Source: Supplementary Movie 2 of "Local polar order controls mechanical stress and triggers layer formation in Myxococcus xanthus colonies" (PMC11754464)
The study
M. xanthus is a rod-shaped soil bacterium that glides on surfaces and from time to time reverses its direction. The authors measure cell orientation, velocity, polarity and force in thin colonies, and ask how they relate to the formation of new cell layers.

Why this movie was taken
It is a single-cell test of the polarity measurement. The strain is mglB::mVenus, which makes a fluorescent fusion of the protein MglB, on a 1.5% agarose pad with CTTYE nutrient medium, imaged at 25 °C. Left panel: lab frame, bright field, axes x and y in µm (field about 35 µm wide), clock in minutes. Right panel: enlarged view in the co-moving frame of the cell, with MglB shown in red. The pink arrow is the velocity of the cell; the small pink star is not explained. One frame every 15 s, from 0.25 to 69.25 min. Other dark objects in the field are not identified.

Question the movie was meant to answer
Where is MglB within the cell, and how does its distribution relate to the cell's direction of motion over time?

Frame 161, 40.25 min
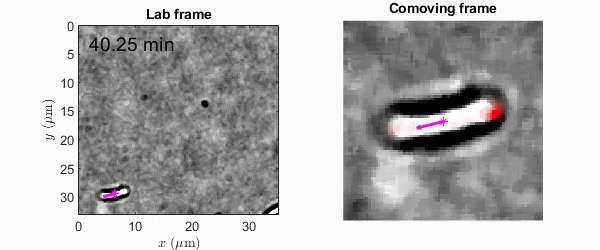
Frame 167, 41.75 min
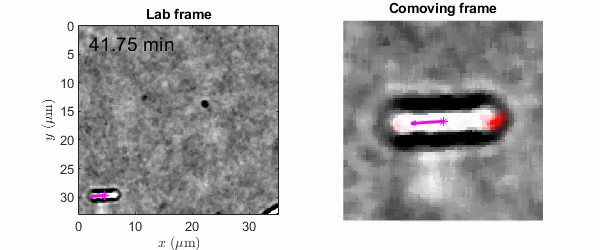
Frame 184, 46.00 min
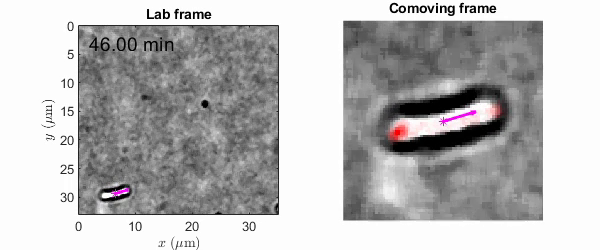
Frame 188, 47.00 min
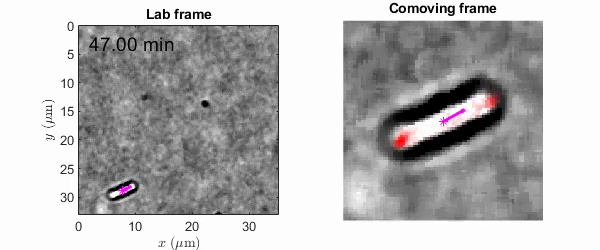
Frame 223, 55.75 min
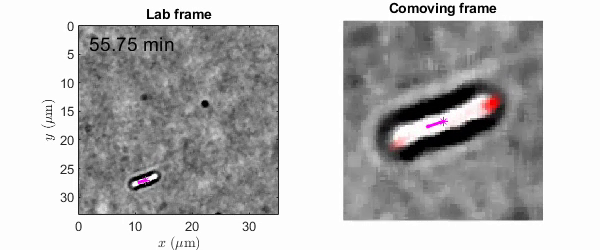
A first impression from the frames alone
The cell keeps gliding forward while its two poles hold about equal MglB, then restores its polarity without reversing. Seen: the leading-pole patch is strong at 49.50 min, the notes record parity at 50.75–51.00 min, and at 51.50 min the rear is again richer while the velocity still points the same way. In earlier work MglB, with RomY, inactivates MglA, so equal MglB would be expected to weaken the front. Inference: MglB distribution alone does not set direction. Active MglA or already assembled gliding complexes may carry the heading through a brief loss of MglB asymmetry. For the study's method, polarity read from MglB would be ambiguous here.

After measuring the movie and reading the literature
Bacterium's rear marker briefly evens out, then retreats
In one gliding Myxococcus cell, the protein that marks the rear became about equal at both ends for about half a minute while the cell kept moving, then partly recovered, and the cell reversed about two and a half minutes after parity.

This report rests on one event in one cell of one movie, measured from a rendered overlay. The decisive tests, raw MglB intensities and simultaneous imaging of MglA or RomR, could not be run.

MglB normally marks the rear of a gliding Myxococcus cell. The first reader saw it even out between the poles at about 50.75-51.00 min while the cell moved on. That is confirmed in the overlay. The front holds about 40% of the rear signal at frames 184-197, about 70-77% at 198-202, reaches or exceeds it at 203-204 only, and falls to about half at 206-210. Frames 198-204 are the only near-parity frames away from reversals, and none of the three other runs has an excursion as large. Significance depends on the noise assumed: negligible probability by chance with this run's own noise, but 0.08 with the noisiest run's.

The cell keeps gliding, at about 0.8-0.9 um/min against 1.1 before, measured against agar texture. A centroid track suggesting a stall was not supported.

The first reader's account leaves out the sequel: recovery is partial, MglB crosses again at frame 212, and the cell reverses at about frame 214. I read the event as an incomplete switch before a completed one, about 50% likely. Several measurements weaken this. The rear barely loses signal while the front more than doubles, so transfer is not shown; frame-by-frame display scaling might hide it. Body haze rises at parity and at the final switch, but also at times without a switch. The other two reversals had no separate excursion before them. Ordinary fluctuation in a weakly polarised run is the main rival, and a local fluorescence-focus effect is not excluded.

The claim that MglB alone does not set direction is partly supported. In 3 of 3 reversals of this cell MglB crosses parity 32-40 s before the cell stops. Parity in the window lasts about 30 s, within that lag. Heading memory in MglA or gliding complexes is possible, but untested and not required.

The source paper uses MglB as a rear marker and does not report the event in the passages and figures checked: Fig. 1e, Figs S18 and S19, and text. The nearest paper opened, PMC9481161, found MglB-mVenus almost exclusively bipolar asymmetric in moving cells. What remains new is one time-resolved return trip to parity. It is a lead of moderate interest, not evidence for a mechanism.

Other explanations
1. Weakly polarised run plus ordinary fluctuation of MglB at the front pole, with no switch attempt. For: state 3 is less asymmetric (omega about -0.42 against -0.60 to -0.73); little rear loss; noise of the most variable run gives P = 0.08. Against: contiguous 7-frame run unlike the other 3 runs. About 0.3.
2. Display, threshold or local fluorescence-focus artefact. For: the overlay maximum is 250-255 in every frame, suggesting rescaling; A+B and haze rise together at 203-204. Against: a common gain does not move a ratio; few saturated pixels; bright-field end-ring darkness is unchanged; almost no arrow pixels masked at A. Fluorescence tilt or focus at one end is not excluded. About 0.2.
3. First reader's mechanism: active MglA or assembled gliding complexes carry the heading. Compatible but untested; not needed beyond the lag present in 3 of 3 reversals. About 0.3 as a contributor, not exclusive with the best explanation.
4. A real stall hidden by the arrow. A centroid track suggested one; background-texture tracking shows continued motion. Rejected.

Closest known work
Nearest, PMC9481161 (opened): MglB-mVenus in moving cells at 30 s, asymmetry index, 53 data points, first/last frames around reversals excluded; 'almost exclusively bipolar asymmetric'; symmetric means omega < 0.2. Same protein and index. It also says RomY binds MglB weakly, so GAP activity is mainly at the MglB-rich pole. Left as new: the time course of one return trip to near parity (|omega| 0.03-0.19 over frames 198-204) in a cell that keeps moving. Its Fig. 5D points were not viewable, so isolated near-zero points there are not excluded.
PMC2907295 (opened): MglB-YFP pole intensities over time; relocates at reversal within about 30 s. No return trip in the passages read; its Fig. 3B was not viewable.
PMC6876712 (opened): gated-oscillator summary: MglA moves first, movement pauses, then MglB relocates. Here MglB crosses parity before the stop in 3 of 3 reversals.
PMC3420945 (opened): snapshots, MglB 25% bipolar in wild type.
PMC3441718 (opened): MglB mostly bipolar asymmetric; a pole ratio <= 2 counts as symmetric.
PMC7332107 and PMC10329633 (opened): polarity-network models; no MglB parity in a moving cell in the passages read.
The gated relaxation oscillator paper was not found by search and was not read.

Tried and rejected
The first red measure counted arrow pixels as MglB; replaced by R - max(G,B) with the arrow masked. The lab-frame centroid track suggested a near stop at frames 202-205; not supported by texture tracking. Haze as a switch signature was weakened: peaks also occur at frames 29, 72-73 and 187. Transfer of MglB from rear to front was looked for and not shown. Movie 3 cannot give pole ratios.

